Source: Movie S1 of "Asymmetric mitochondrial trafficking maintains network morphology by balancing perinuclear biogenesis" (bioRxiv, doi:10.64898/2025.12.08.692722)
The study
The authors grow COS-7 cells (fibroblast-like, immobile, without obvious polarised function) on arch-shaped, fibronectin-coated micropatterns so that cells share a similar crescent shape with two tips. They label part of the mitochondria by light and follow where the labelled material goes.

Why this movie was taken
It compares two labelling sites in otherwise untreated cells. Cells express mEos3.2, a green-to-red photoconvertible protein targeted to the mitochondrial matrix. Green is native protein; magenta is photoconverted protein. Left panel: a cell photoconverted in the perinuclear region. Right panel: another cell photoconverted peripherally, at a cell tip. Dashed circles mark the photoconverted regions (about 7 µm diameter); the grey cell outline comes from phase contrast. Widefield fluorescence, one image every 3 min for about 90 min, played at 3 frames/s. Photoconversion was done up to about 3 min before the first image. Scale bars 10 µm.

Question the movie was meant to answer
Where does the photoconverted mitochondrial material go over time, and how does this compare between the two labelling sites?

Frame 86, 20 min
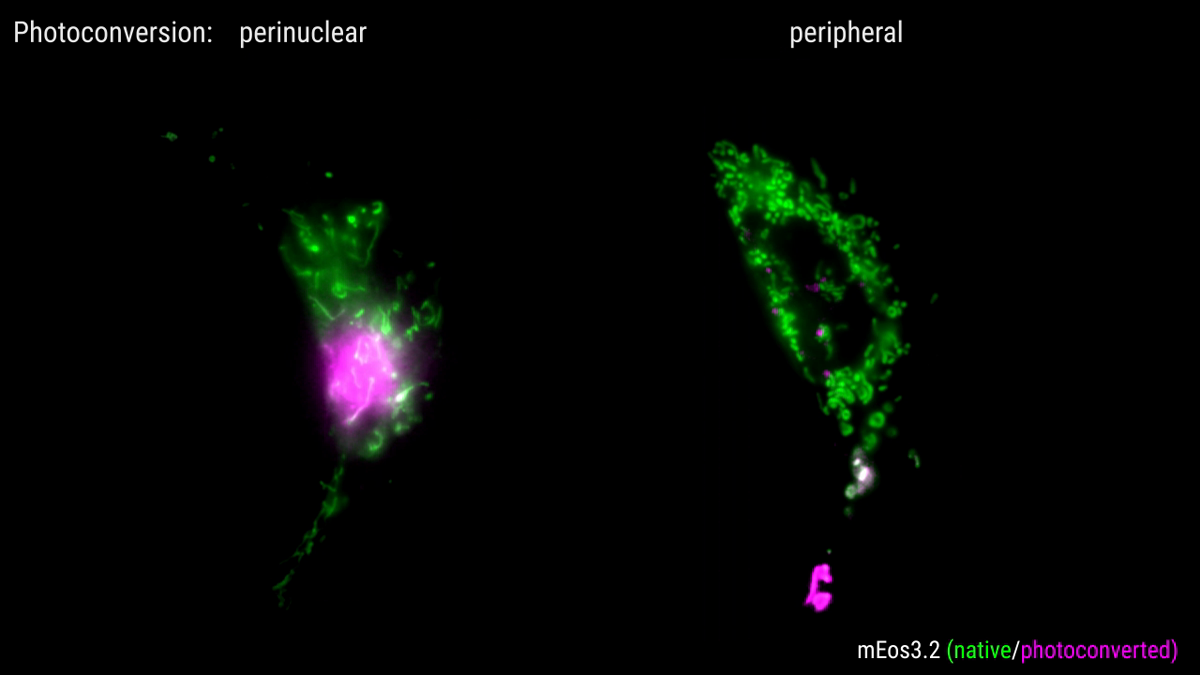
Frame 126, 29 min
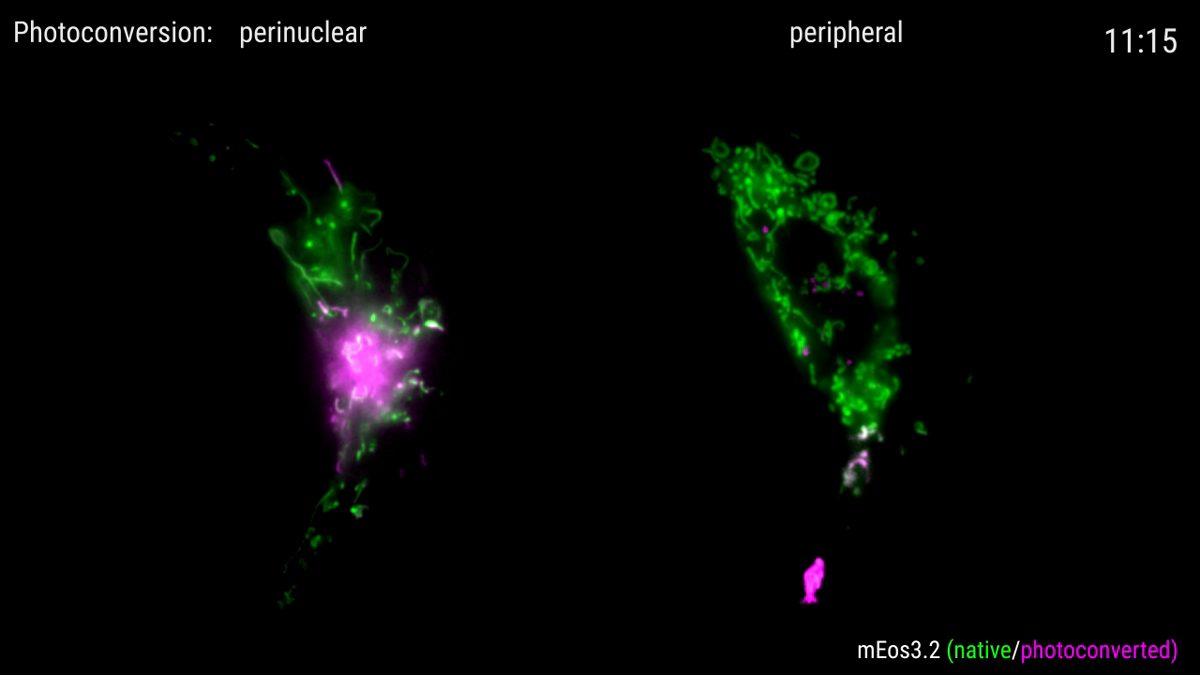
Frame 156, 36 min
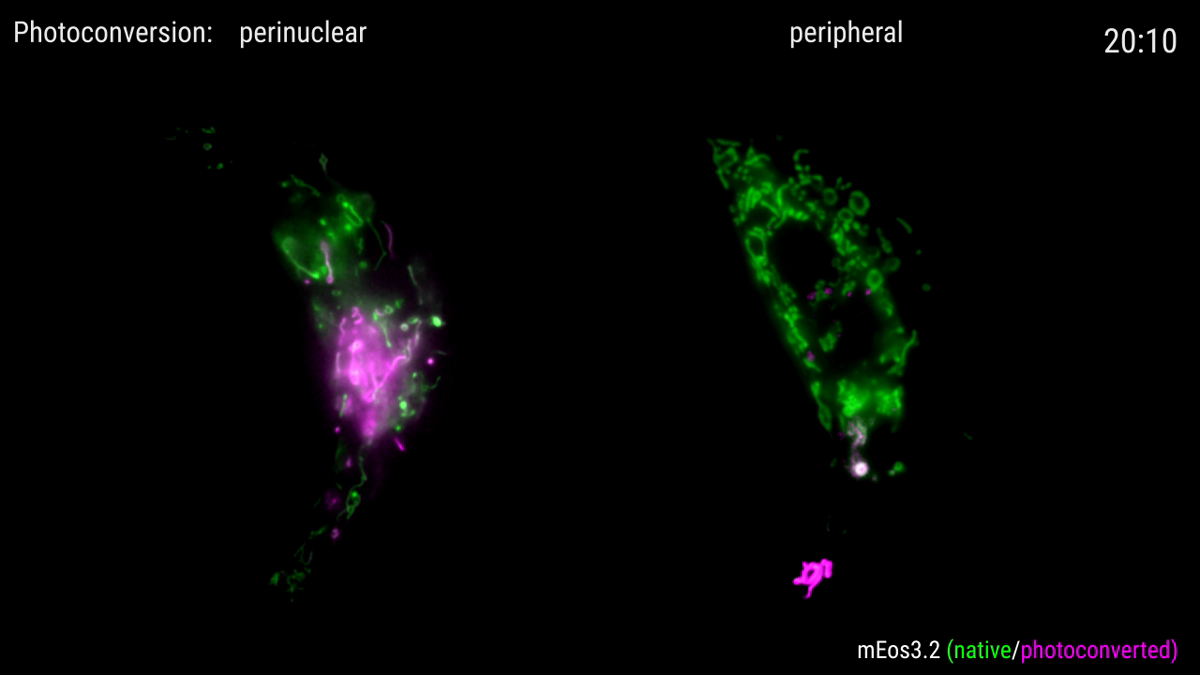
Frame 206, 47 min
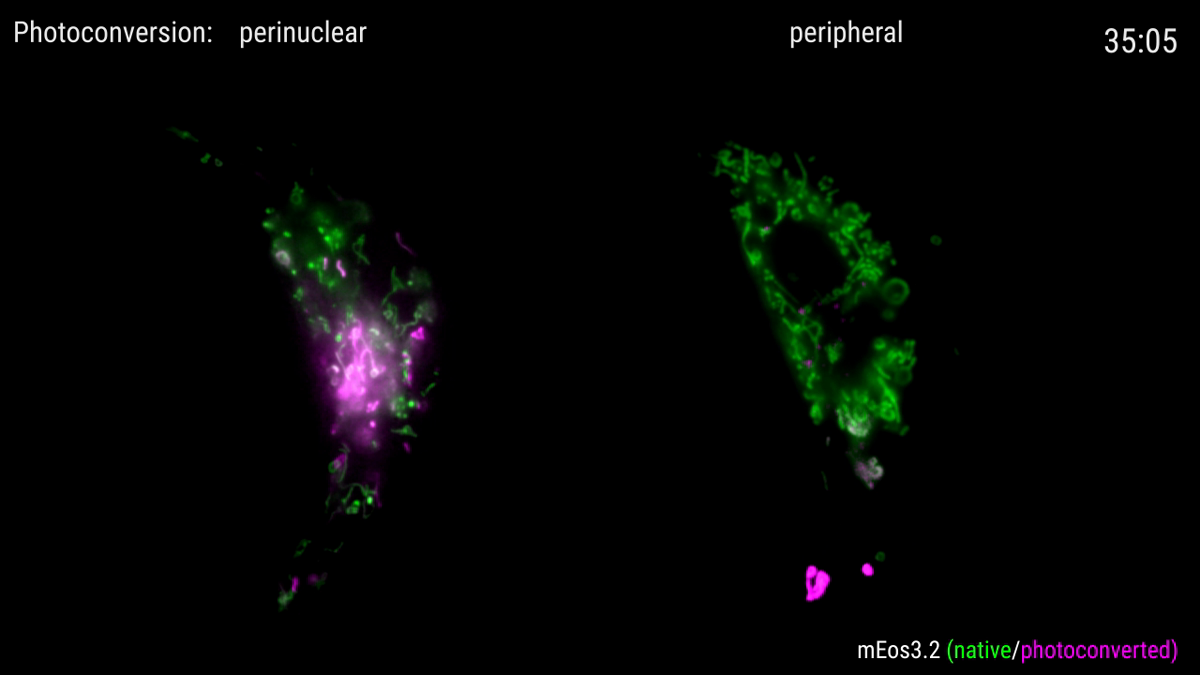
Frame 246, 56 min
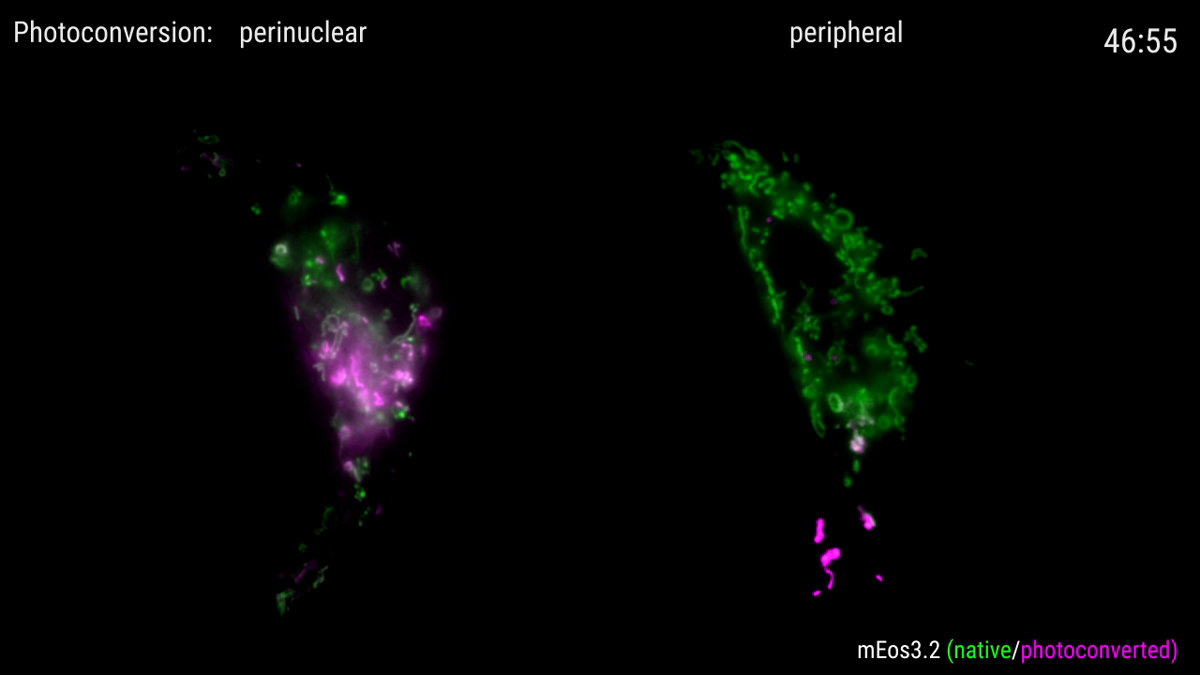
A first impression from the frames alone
A second, accidentally labelled group also fails to spread inward, although it touches the main population. Seen: the mixed group present at the first time point remains a pale patch at the edge of the main population through 88 min. It reshapes, sends a process outward near 66 min and dims, but no gradient of converted protein builds deeper inside. Inference: this is an internal control the notes did not exploit. The empty gap cannot explain poor inward spread here, because these mitochondria lie against partners. Either inward transport and fusion are limited in this fragmented cell as a whole, or dilution into a large native pool hides them. The contrast between panels may therefore partly reflect cell state rather than labelling site.

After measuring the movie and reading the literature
Stray label creeps inward; deeper spread cannot be seen
In the one tip-labelled cell shown, a second patch of partly labelled mitochondria does shift its label about 5 µm inward, but the movie's display hides weaker label, so the patch cannot serve as a control showing that inward spread fails.

What cannot be settled comes first. The movie shows one tip-labelled cell, with black-clipped background, saturated tip red and one image per 3 min. No fusion event can be seen, and the tests for content sharing disagree.

The second group is real. At matched green brightness it carries several times the red of the rest of the body, so it contains converted protein. How it was labelled is unknown; 'accidental' is an assumption.

It is not stationary. Red shifts from the outer to the adjacent inner band within 12-20 min, about 5 µm, although the front is noisy and partly retreats at the end. Pixels of intermediate red fraction become commoner, even at matched green. So 'no gradient builds' is too strong.

Whether mitochondria shared content is less clear than it first looked. Sliding the initial group inward over the body, with no exchange, reproduces the rise in intermediate pixels, and a filter for in-focus structure shows no loss of high-red objects. In favour of sharing, high-red pixels at matched green fall well below what overlap or dimming alone gives, and two sharply focused rings are intermediate. I put substantial content sharing at about even odds.

The object at 66 min is redder than anything connected to the group one step earlier, which suggests arrival from the tip and not outward growth. But the edge does not gain what the tip loses, and steps of similar size occur at other times. This stays unresolved.

The absence of deeper label says little. Red below roughly a third of the group's starting level is hidden, and spreading all its label through the body would give about 3 grey levels. Bleaching alone is too small, judging by the other cell; defocus may contribute to a dip at 24-30 min. Dilution is therefore compatible with the data but not demonstrated, and true limits on inward transport or fusion are not excluded.

The patch is thus not a working internal control, and it does not support the idea that the contrast between panels reflects cell state. One cell per site cannot test that. The paper pools 16 peripheral and 29 perinuclear cells, names fragmentation and geometry as contributors, shows that network state changes perinuclear spread, and models a detection threshold without which simulated peripheral spread nears perinuclear. The patch appears in Fig 1D and S1B without comment in the passages read. Limited spread of matrix EosFP was reported in Vero cells.

Little is new: one off-target group in one cell that shifts its label a short way inward. Unclipped raw data would be needed for more.

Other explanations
1. Displacement or overlap of labelled organelles without content exchange: about 0.4 as the main local process. For: overlap null and top-hat test. Against: loss of >0.4 pixels at matched green, intermediate in-focus rings, body edge almost stationary, y 431 to about 420, in the first 40 min.
2. Inward transport and fusion truly limited in this cell (reader's first option): cannot tell, about 0.3 that it also holds. For: visible spread is only about 5 µm. Against: no power to see deep spread.
3. Dilution into the native pool (reader's second option): compatible with all measurements, not demonstrated; no lost label was recovered deeper.
4. Bleaching alone: <0.05. Left-cell red falls about 15% in 90 min (early saturation there makes this approximate); red around the group falls from 139k to about 80k, mostly within 30 min. Bleaching cannot explain the inner-band rise.
5. Focus loss: contributor, about 0.3; upper red 118k at 21 min, 68k at 30 min, 100k at 36 min.
6. Bleed-through or autofluorescence as the group's colour: <0.05.
7. Delivery from the tip at 63-66 min: about 0.35; object ratio fits, mass balance and step correlation do not.
Origin of the group's label (stray 405 nm light, or an early fused tip mitochondrion) is untested; 'accidental' is not shown.

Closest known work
Nearest: PMC8301041 (opened). Vero cells, locally photoconverted matrix EosFP: only minor spread out of the area up to 50 min despite fusion and fission. Same: probe type, monkey kidney line, limited spread. Differs: unpatterned, no off-target edge group. Left as new here: only that one off-target group is visible in this cell and shifts inward about 5 µm.
PMC13079940 (opened): theory of material spreading in fused and fragmented networks, citing this preprint; no such experiment.
PMC3368829 (opened): mitoKaede in motor neurons, dispersal and dilution by fusion over about 18-24 h.
PMC11076292 (opened): actin wave and hetero-fusion in HeLa cells.
PMC3359327 (not opened; abstract): fusion-fission event patterns.

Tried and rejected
Went against my first reading: overlap null and top-hat test weaken the fusion claim; tip-edge mass balance and step correlation fail to support a tip delivery. Ratio histograms alone are therefore no longer used as proof of mixing. Front position: noisy. Registrations in checks were poor and discarded; a check reached r=0.92 with residual misalignment above title red 38. Left cell: ratios rise widely, but it has far more label and is not a matched positive control. Not possible here: unclipped raw data, z-stacks, faster frames, deliberate edge labelling.

